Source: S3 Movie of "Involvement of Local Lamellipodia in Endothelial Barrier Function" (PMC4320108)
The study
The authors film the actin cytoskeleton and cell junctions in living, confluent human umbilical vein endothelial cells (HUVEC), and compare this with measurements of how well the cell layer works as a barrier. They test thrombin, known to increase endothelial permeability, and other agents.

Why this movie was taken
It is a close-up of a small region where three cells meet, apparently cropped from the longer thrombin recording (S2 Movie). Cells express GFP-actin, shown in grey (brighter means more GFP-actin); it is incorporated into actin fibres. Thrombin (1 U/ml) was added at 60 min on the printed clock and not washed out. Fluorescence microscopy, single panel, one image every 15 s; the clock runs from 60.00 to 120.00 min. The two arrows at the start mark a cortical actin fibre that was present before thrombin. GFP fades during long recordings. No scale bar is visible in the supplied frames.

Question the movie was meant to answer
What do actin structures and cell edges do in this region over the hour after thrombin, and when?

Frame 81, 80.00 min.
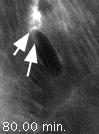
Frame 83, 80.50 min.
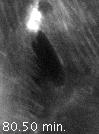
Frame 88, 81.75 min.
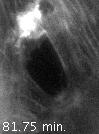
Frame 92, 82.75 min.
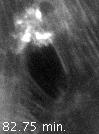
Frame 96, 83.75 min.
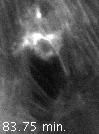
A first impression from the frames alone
The contracted actin mass converts within about 2-3 min into the first closing lamellipodium. Seen: the compact mass (80.50) develops a ruffled fringe and fan (81.50-81.75), breaks into foci with a new band beside the held strand (82.25-82.75), and a sheet advances while the older foci fade (83.75). Inference: the site of strongest contraction becomes the site of protrusion, either by subunit reuse or because Rho-type signalling switches locally to Rac/Arp2/3. This would couple the size of the injury response to repair. Which cell protrudes is unresolved.

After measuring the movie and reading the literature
Actin burst where a cell gap starts closing
In one gap that opened between vessel-lining cells after thrombin, the recoiled edge turned round within half a minute while a bright actin patch there was still growing, so the patch looks like part of the closing protrusion; in the only other gap we could check, the edge beside the actin patch did not close.

The first reader proposed that a contracted actin lump at the head of a thrombin gap converts within 2-3 minutes into the first closing lamellipodium, so that the strongest contraction marks the site of repair.

The tests this needs come first. Subunit reuse needs photoactivation, a Rho-to-Rac switch needs sensors, and cell ownership needs a membrane label; none can be done on GFP-actin footage. The generality test could be run on one other gap, and came out against the idea. In S5 an actin focus forms at the apex of a suddenly opened gap, but the apex sector of the hole does not shrink (598 px at 38.5 min, 640 at 43.5), while the neighbouring sector starts closing before S1P and nearly closes after it. The count is therefore 1 of 2 gaps with the first sheet at the largest focus.

The sequence of shapes in this gap is real, is present in the uncropped S2 recording of the same cells, and is not drift. The order does not fit conversion. The edge stops recoiling at 80.50-80.75 min and advances from 81.00. The excess actin signal grows from 65k at 80.5 to 104k at 82.0. Most of the signal outside the original outline of the mass appears before the old mass dims. I infer that the mass is mainly part of the protrusion.

Several measurements weaken this. Brightening began during recoil, and a focus sat at the fibre tip beforehand. After 82.0 the old outline loses signal while the outside still gains, and bright material drifts gapwards, so some transfer is possible. The total of a wider region is flat, so new assembly cannot be separated from redistribution. Saturation hides the core at 81.5.

The sheet itself looks ordinary: roughly 5 um at about 1.6 um/min with an approximate scale, close to the authors' averages for local lamellipodia after thrombin. It cleared about 80% of its sector and stalled; the opposite end closed later with no bright mass. Foci also appear at this corner when no gap is open.

The source paper already reports recoil followed by closure by lamellipodia. Figs 1 and 3 and S4 and S5 Figs do not describe the mass. Retraction tied to a Rac1 rise is known in single-cell edges. What remains is a timing detail of one gap; a link between injury size and repair cannot be assessed from it.

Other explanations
R1. Contracted bundle disassembles and its subunits feed the sheet: about 13%. For: bright material drifts gapwards; the old outline loses signal after 82.0 while the outside still gains; the wide-region total is flat. Against: most outside gain came before the old outline dimmed, and the edge advanced before the mass peaked. Needs photoactivation; saturation weakens the comparison.
R2. Local Rho-to-Rac switch as the specific cause: about 12%, compatible with the main reading. For: known in kind. Against: no sensor here; in S5 the apex with the focus did not protrude.
R3. Membrane and cytoplasm piling up in widefield, then re-spreading: about 11% as the main cause, a likely contributor before 80.5. For: brightening during recoil; flat wide-region total. Against: fibrous texture, new band, growth after recoil ends.
R4. A neighbouring cell protruding at the junction as the whole explanation: about 4%. Ownership is unresolved.
R5. Artefact (drift, focus, scaling, repeated frames): excluded for the event itself by; saturation still limits the intensity comparison.

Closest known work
Nearest opened: PMC4320108 (source): same gap, recoil then closure by local lamellipodia. What is left as new: in this one gap, the edge reverses before a local actin mass peaks, and the opposite margin closes later with no bright mass.
PMC8942371 (opened): RhoA-GTP precedes retraction and Rac1-GTP peaks at maximal retraction velocity and rises before protrusion. Same in kind (retraction tied to a Rac1 rise); differs in using sensors on edge cycles, with no monolayer gap or actin mass.
PMC4766498 (opened): Rho GTPase programmes in fibroblast protrusion and retraction; differs in cell type and stimulus.
PMC4857094 (opened): thrombin activates RhoA/B/C in primary endothelial cells; passages read do not treat gap-closing sheets.
Martinelli et al. (not opened; my guess at its id was not in the open collection): cited by the source for ventral lamellipodia closing transmigration pores. That loss of tension triggers it is from memory, a lead only, and could remove most novelty.
PMC8185649 (abstract only): WAVE at saddle curvature and sealing of endothelial holes.
PMC4254100 (abstract only): Rac1 in recovery after thrombin.

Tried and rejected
S3 mass area as the main measure: saturation, and drawn arrows up to frame 81; S2 used instead. Conservation test: inconclusive, because the total of the wider region is flat within its frame-to-frame scatter. S1 tip intensity: annotations contaminate it. S5 as a replicate: came out against, though most of its closing happened after S1P. S7: no actin label. Literature searches for a contracted actin mass turning into a gap-closing sheet: nothing found.

